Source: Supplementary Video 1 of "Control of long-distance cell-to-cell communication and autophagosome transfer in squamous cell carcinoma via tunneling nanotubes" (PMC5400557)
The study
The authors culture human head and neck squamous cell carcinoma lines and look at tunneling nanotubes, thin membrane tubes that can link cells at a distance. They ask how such tubes arise, what they contain and what controls them.

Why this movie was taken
It is part of the basic description of untreated cells. The cells are most likely SCC38, a line with an epithelial-like phenotype, grown on a flat culture surface. It is a single-panel, greyscale time-lapse that appears to be phase contrast; there is no fluorescent marker, so brightness reflects optical properties and not a particular molecule. There are 15 frames. No clock is printed and the frame interval is not stated for this movie. Scale bar 50 µm.

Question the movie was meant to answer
How do the cells move and change shape relative to one another, and do any thin connections between them appear, change or disappear over time?

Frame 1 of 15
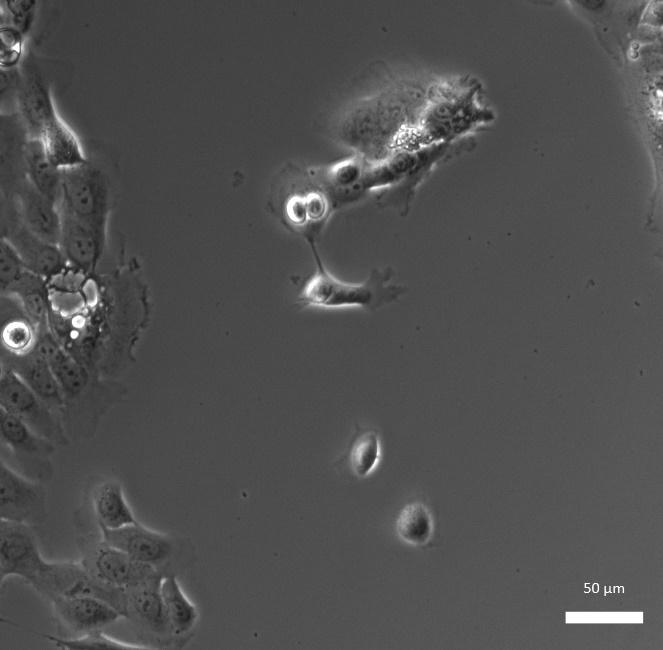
These carcinoma cells keep much of their epithelial habit: they hold together in islands through cell-cell adhesions, while cells at free edges push out flat, actin-driven lamellipodia and pull against the substrate. In other cell types, tunneling nanotubes form either when a protrusion reaches a neighbour or when two touching cells move apart and draw membrane out between them (PMC7226329). The movie can separate these routes by showing whether contact precedes the thread.

At the start, the left-hand colony borders open substrate with broad, ruffled lamellae, and one of its edge cells carries large vacuoles, possibly a sign of stress. A bright round cell in that colony has probably let go of the substrate to divide, though a dying cell could look similar. A separate small group lies below the colony across a strip of bare substrate, and a straight dark thread, visible for about 45 µm, already runs to it from beyond the view. In the small central cluster, two rounded, closely paired bodies resemble daughters just after division. Just below them, a tapered process roughly 25 µm long joins the cluster to an elongated cell whose ruffled front points away from the colony. That polarity would suit a cell pulling away and stretching its link, but one frame cannot show how either link arose. Phase contrast also cannot tell an open tube from a retraction fibre or trailing tail. Two compact cells below the cluster sit alone, without visible links.

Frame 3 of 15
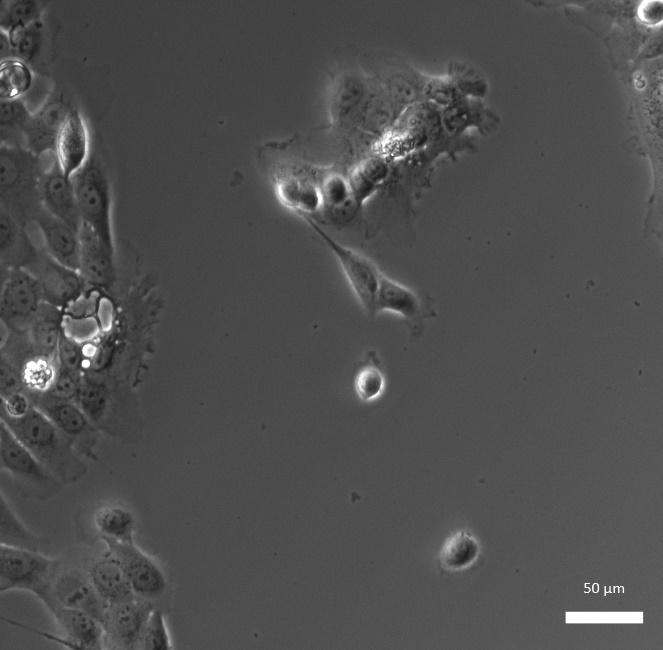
The tapered link holds while the cells at both ends move, so it behaves like an adhesive, tension-bearing tether. The elongated body swings into line with the link, which lengthens from about 25 to 35 µm. Stretching by migration probably explains this, although the cell body narrowing into its own tail would look similar. Contact came before the lengthening, but the link's origin is still unseen. The "single" elongated cell now shows an internal boundary and is better read as two adherent cells, with the ruffled leading one perhaps pulling.

The paired round bodies lose their bright halos as a lamella spreads beside them, which fits daughters re-adhering after division. The round cell in the left colony instead blebs into a knobbly cluster, so it was probably dying, not dividing.

The two lone cells separate. The upper one travels about 45 µm toward the linked pair, ruffled front first, but has not touched it.

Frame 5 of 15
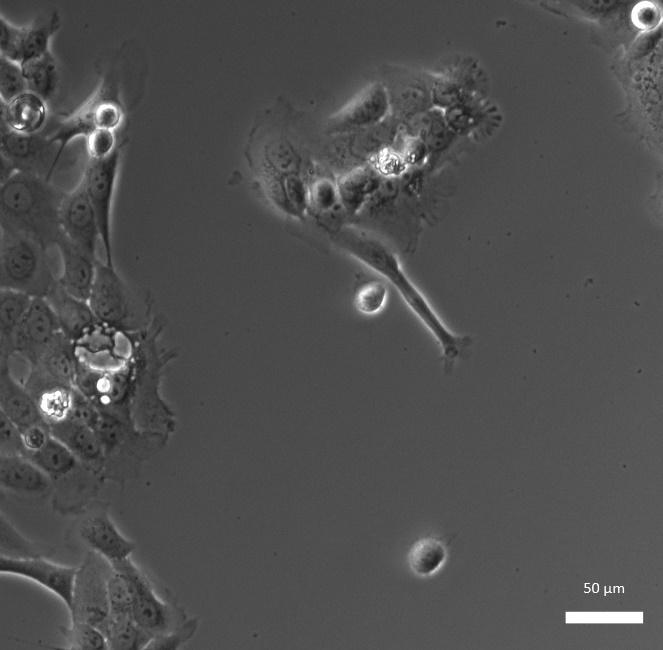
The linked pair has not snapped its tether. The rear cell's body appears to have flowed into it and spread against the cluster, so the thin link becomes a broad cytoplasmic extension. Meanwhile the leading cell is drawn out into a narrow strap, its ruffled tip about 30 µm farther out. This weakens my reading that migration was simply stretching the link and favours a living cell process that can be reabsorbed. The upper lone cell has travelled another 55 µm and now lies against the base of the strap, though true adhesion is unproven.

The left colony gives clearer contact-first evidence. Two adjoining edge cells move apart, their nuclei separating from roughly 45 to 75 µm, and the upper one tapers into a tail still touching the lower. Nearby, a bright spindle-shaped cell becomes two joined round bodies, probably daughters in cytokinesis. The flat cell beside them, previously bordered by neighbours, pulls its rear away from the colony and leaves a thin, straight tail about 28 µm long stretched back to it, so separation after contact does draw out a thread here. Vacuolated and blebbing cells are carried along as colony cells shift together.

The central pair has flattened further, supporting post-mitotic spreading.

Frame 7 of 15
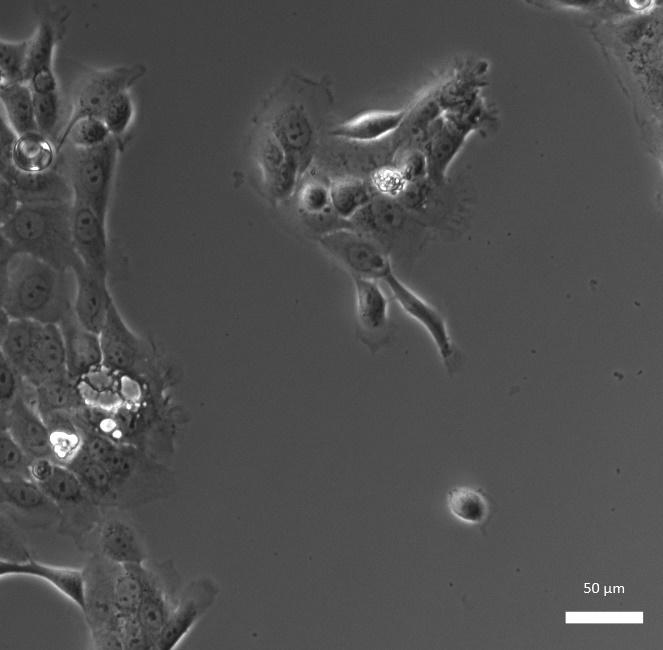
The lone cell has now attached to the linked pair, which need not stop it migrating: over this interval it loses its bright halo, flattens and elongates, keeping its inner end against the rear cell while a small lamella spreads at the other. Contact-triggered adhesion probably stabilised it, although substrate spreading alone could contribute. The former strap narrows to a thin neck where it meets the rear cell, whose nucleus now shows clearly in a flatter body. Its tip ruffles less and advances little, so traction there has probably weakened.

In the left colony, the paired round bodies darken and flatten into adjoining cells, supporting recent division. The flat cell next to them keeps its trailing tail, which thickens and then thins again to a thread of about 34 µm reaching back beside a ringed round body, as a living process under tension might. The tapered tail between the edge cells below is instead reabsorbed into a continuous edge, so that contact-first separation yields no lasting thread. The straight thread spanning the lower group's margin fades and is gone.

In the central cluster, the flattened daughters at its tip stay spread, while the rounded cell beside them was their neighbour all along. The cluster pulls into two lobes, its upper cell tightening into a bright spindle, which suggests contractile tension or early rounding for division. The second lone cell migrates about 40 µm, still unattached.

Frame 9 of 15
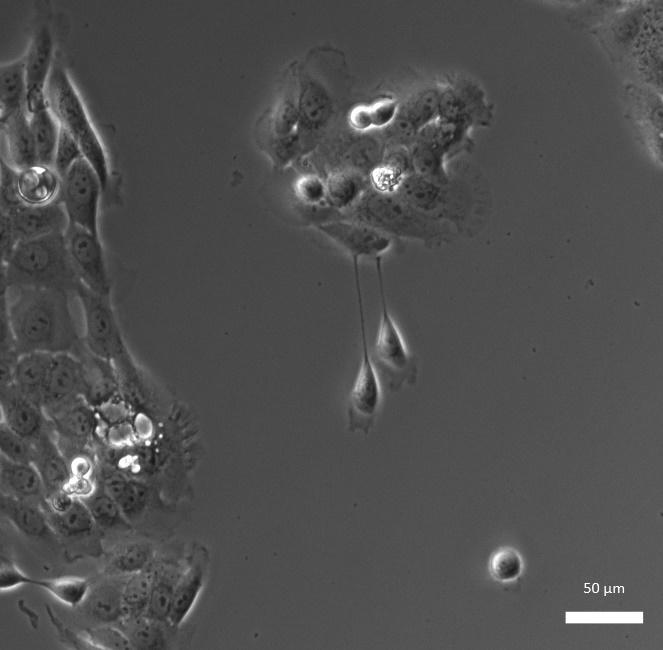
The two lower cells now migrate away from the rear cell while staying attached, and each draws its own trailing end into a thin thread. The former lone cell gives the clearest case: it arrived without a visible link, made contact, then crawled off lamella-first. Midway its rear is a tapering cell process about 30 µm long, and by now that tail has thinned into a straight thread about 70 µm long. The strap cell first shortened into a compact body on a neck of about 20 µm, then moved outward on a thread of about 40 µm. Forward traction against a persistent adhesion probably pulls out the membrane, favouring contact-then-separation over a protrusion finding its target. The threads could still be retraction fibres, and whether either is open is unknown.

In the central cluster, the spindle cell shortens and becomes two joined round bodies, so its tightening was probably mitotic rounding rather than tension alone. In the left colony, the blebbing cell divides unevenly into a smooth bright ball and a knobbly mass, more like a dying cell fragmenting than a division. The colony cell that trailed a tail beside the ringed body has lost it. Lamellae spreading down from the colony reach the lower group, narrowing the bare gap between them. The second lone cell moves about 45 µm, now rounder and still unattached.

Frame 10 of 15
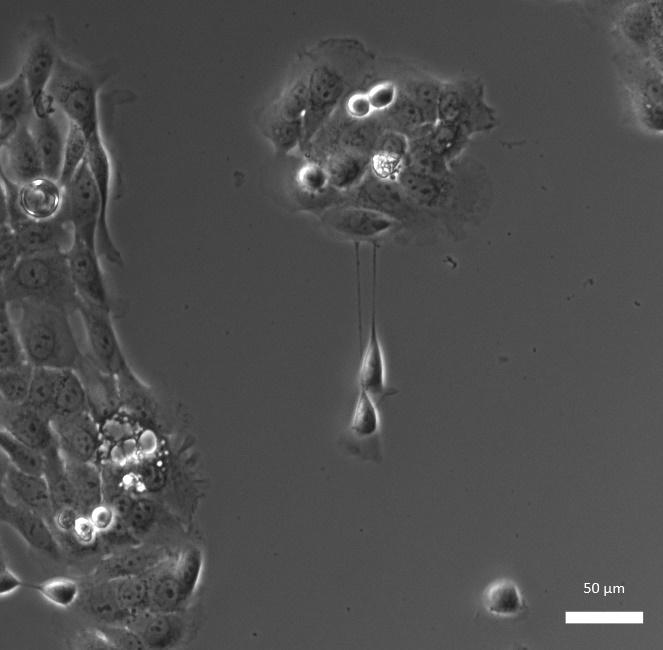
The tethers survive further stretching, and both ends contribute: the two outer cells crawl about 15–20 µm outward while the cluster, carrying the rear cell, shifts about 9–12 µm the other way. The upper cell's thread grows from about 40 to 60 µm. The lower cell's thread is visible for about 70 µm before passing beside the upper cell, and probably continues to its own cell, nearly 100 µm from the rear cell. Both threads look thinner, as expected if a limited membrane reserve is drawn out under tension, although phase halos prevent true width measurement. They also stay straight while swinging sideways, the upper one by about 6 µm in mid-course, so they are probably suspended between cells and not stuck to the substrate along their length. That weakens the retraction-fibre reading without showing that they are open. The upper cell now reaches the lower one's rear, making a new contact whose adhesion is unproven; the lower keeps a broad leading lamella.

The rear cell flattens into a lens along the cluster margin, probably anchored by its neighbours. The cluster's paired round bodies remain joined, fitting unfinished division.

The second lone cell moves about 20 µm and begins flattening, still unattached. At the left colony, a bright cell rounds up but keeps a short, thinner link to its neighbour, and the remains of the blebbing cell are now two bright bodies side by side.

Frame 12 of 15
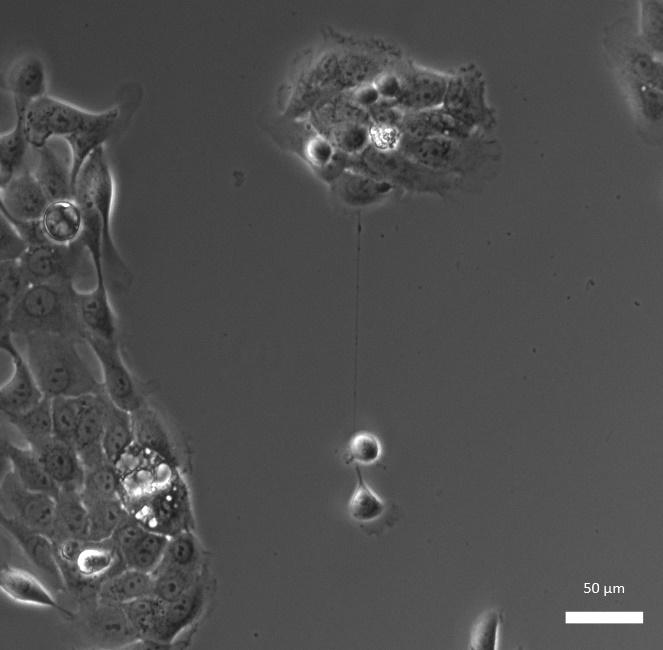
One tether gives way while the other is drawn out to at least 140 µm, so these links tolerate great extension but not equally. Both threads first lengthen to about 90 µm or more. Then the upper cell's own thread disappears and its tapered body rounds up, as expected if it broke or let go and lost its anchor, though the two threads could have zipped together. The survivor meets the upper cell's flank, where the lower cell's thread ran, and probably continues into that cell's tail. The outer cells travel about 50–60 µm outward while the rear cell retreats about 20 µm with its cluster. A small swelling on the thread near the rear cell could be trapped cytoplasm or a merging point.

The cluster's paired round bodies lose their bright halos, fitting daughters re-adhering. At the left colony, the short link first thickens; then only one spindle-shaped body remains in view, drawing away from the lower group on a thin tail about 15 µm long, so whether the earlier link broke or was absorbed is unclear. The colony and the lower group now share continuous borders, closing the bare strip between them, and the ruffled edge beside the vacuolated cell withdraws into a smooth, probably contractile margin. The bright remains of the blebbing cell overlap into one elongated body. The second lone cell is leaving view, still unattached.

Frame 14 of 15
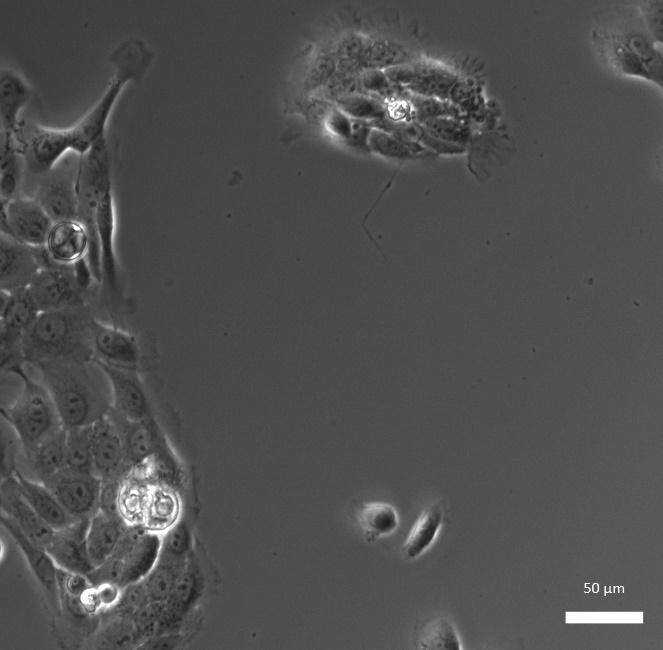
The last long tether breaks, so this link lasted only while membrane and adhesions could bear the pull. First its outer half disappears, leaving a kinked, curled remnant on the cluster, about 70 µm along its course but spanning only about 55 µm, as if slack after tension was lost. The remnant then straightens into two taut segments of nearly the same total length as the cluster retreats, while its bend and tip stay almost in place, suggesting they now stick to the substrate. Its swelling travels with the cluster, favouring trapped cytoplasm or membrane over a fixed adhesion point. The two outer cells swing round on a short neck, then part without a visible thread, so separation after contact does not always draw out a tube.

The cluster tightens around the rear cell, leaving fine marginal filaments that are probably retraction fibres. Its paired round bodies flatten, supporting post-mitotic re-adhesion.

In the left colony, the vacuolated area condenses into a rounded mass with two compartments, perhaps degenerating or engulfed cells. The bright body below it, the remains of the cell that blebbed early on, becomes round and then two joined bodies again; this is probably dying material shifting, not a division. At the free edge, another cell extends its lamella about 30 µm outward while a trailing tail of about 27 µm thins into a thread over the cells behind it. A neighbouring edge cell draws out a thread of about 32 µm that is then lost.

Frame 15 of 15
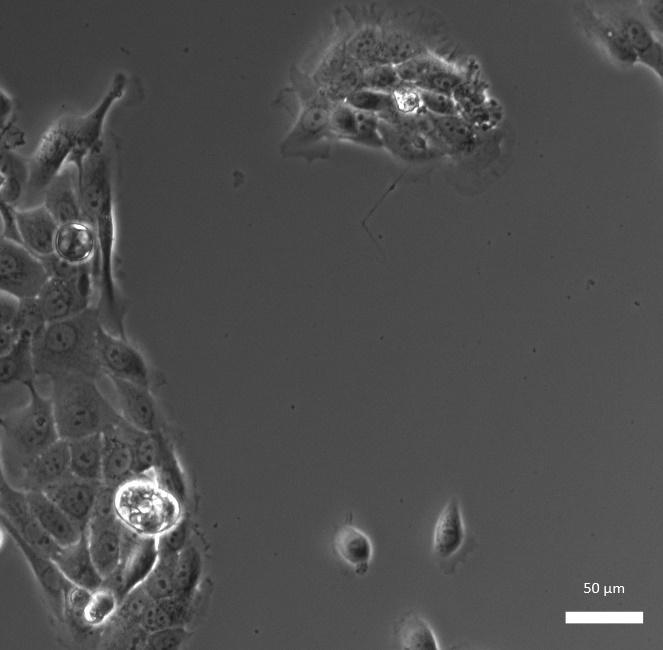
The broken tether now stays as a passive remnant instead of being reeled in. Its bend and tip hold their places, supporting adhesion to the substrate, while its outer part fades, perhaps from thinning. The cluster's retreat has eased at its lower margin, where lamellae spread beside the thread's root and replace some retraction fibres; renewed actin-driven protrusion probably relaxes the pull.

The two outer cells move from about 30 to 60 µm apart, one with a tapered rear and opposite lamella, and still draw out no visible thread. Here long links came from contact and separation, but not every separation made one, and openness was never tested.

In the left colony, the two-compartment vacuolated body becomes one rounded, granular mass with a bright rim, suggesting engulfment, fusion or shared degeneration. Below it, the two bright bodies left by the early blebbing cell overlap into one again and do not spread as daughters would, which fits a dying cell being carried along by its neighbours. The lamella at the free edge collapses, its tip withdrawing about 20–25 µm, yet that cell's thin trailing tail persists at about 30 µm, so rear attachment outlasts front protrusion. A spindle-shaped cell's taper reaches the neighbour below.

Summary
These carcinoma cells combine epithelial cohesion with lamellipodial migration, so a cell can crawl away while still adhering to a neighbour and draw its trailing membrane into a thread. The frame interval is unknown, so times are frame numbers. A short link joins two lower cells to the central cluster at frame 1, lengthens by frame 3, and is absorbed into a broad extension by frame 5. A lone cell arrives against the strap's base by frame 5 and flattens against the rear cell by frame 7. At frame 8 it and the strap cell trail tapering tails from the rear cell, and by frame 9 these are separate threads of about 70 and 40 µm. Outward crawling and cluster retreat stretch them. At frame 12 one thread has broken or merged with the other, and the survivor reaches about 140 µm. It breaks by frame 13, leaving a remnant of about 70 µm that is bent and stuck to the substrate at frames 14–15, while the freed cells part. The left colony meanwhile shifts collectively and joins a separate lower group, with some cells dividing and one blebbing cell carried along as bright remains.

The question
Largely answered for shape and movement, only partly for the nature of the links. The cells migrate singly and as cohesive groups, alternating between rounded, flattened and elongated shapes. Thin connections appear, lengthen and disappear. The former lone cell gives the best evidence for contact followed by separation (unlinked in frames 1–3, in contact in 5–7, its tail tapering at 8 and threaded in 9–11), although contact is judged from a flat image. Left-colony cells draw out shorter tails of about 30 µm in the same way (frames 5–7 and 13–15). I saw no protrusion find a distant partner, but one straight thread at the lower group was already present at frame 1 and gone by frame 6, so its origin is unknown. Loss of the longest tether falls between frames 12 and 13. Contact did not always yield a lasting thread (left-colony edge cells, frames 5–7; outer cells, 13–15). The long threads swing sideways while straight, so they were probably suspended, unlike typical retraction fibres; phase contrast still cannot show whether they were open tubes or closed tethers.

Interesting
1. The tether's swelling moves with the cluster, and the broken thread first lies slack and curled, then persists, bent, on the substrate. It could hold trapped cytoplasm or organelles and leave membrane behind. The persistence is clear; the contents are a guess. Membrane, actin, tubulin and mitochondrial dyes, with photobleaching before rupture, would test this.

2. Much of the left colony travels along its free edge: the vacuolated area moves roughly 150 µm while debris on the open substrate stays put, and the lower group moves far less. The bare strip between them is bridged by lamellae at frames 7–10 and replaced by shared borders by frame 12. I am confident of the motion and the closure. It may reflect adhesion-coupled migration that compacts the colony. Cell tracking with E-cadherin or myosin II inhibition would test this.

3. The vacuolated area condenses into one granular mass, and a ringed round body with internal compartments persists higher in the colony. Either could be engulfment (cell-in-cell), or degeneration or a large vacuole; my confidence is low. The cell that blebs from frame 2 also stays among its neighbours to the end, alternating between one and two bright bodies. Mixed differently labelled cells, confocal stacks, and caspase and lysosome markers would distinguish these.

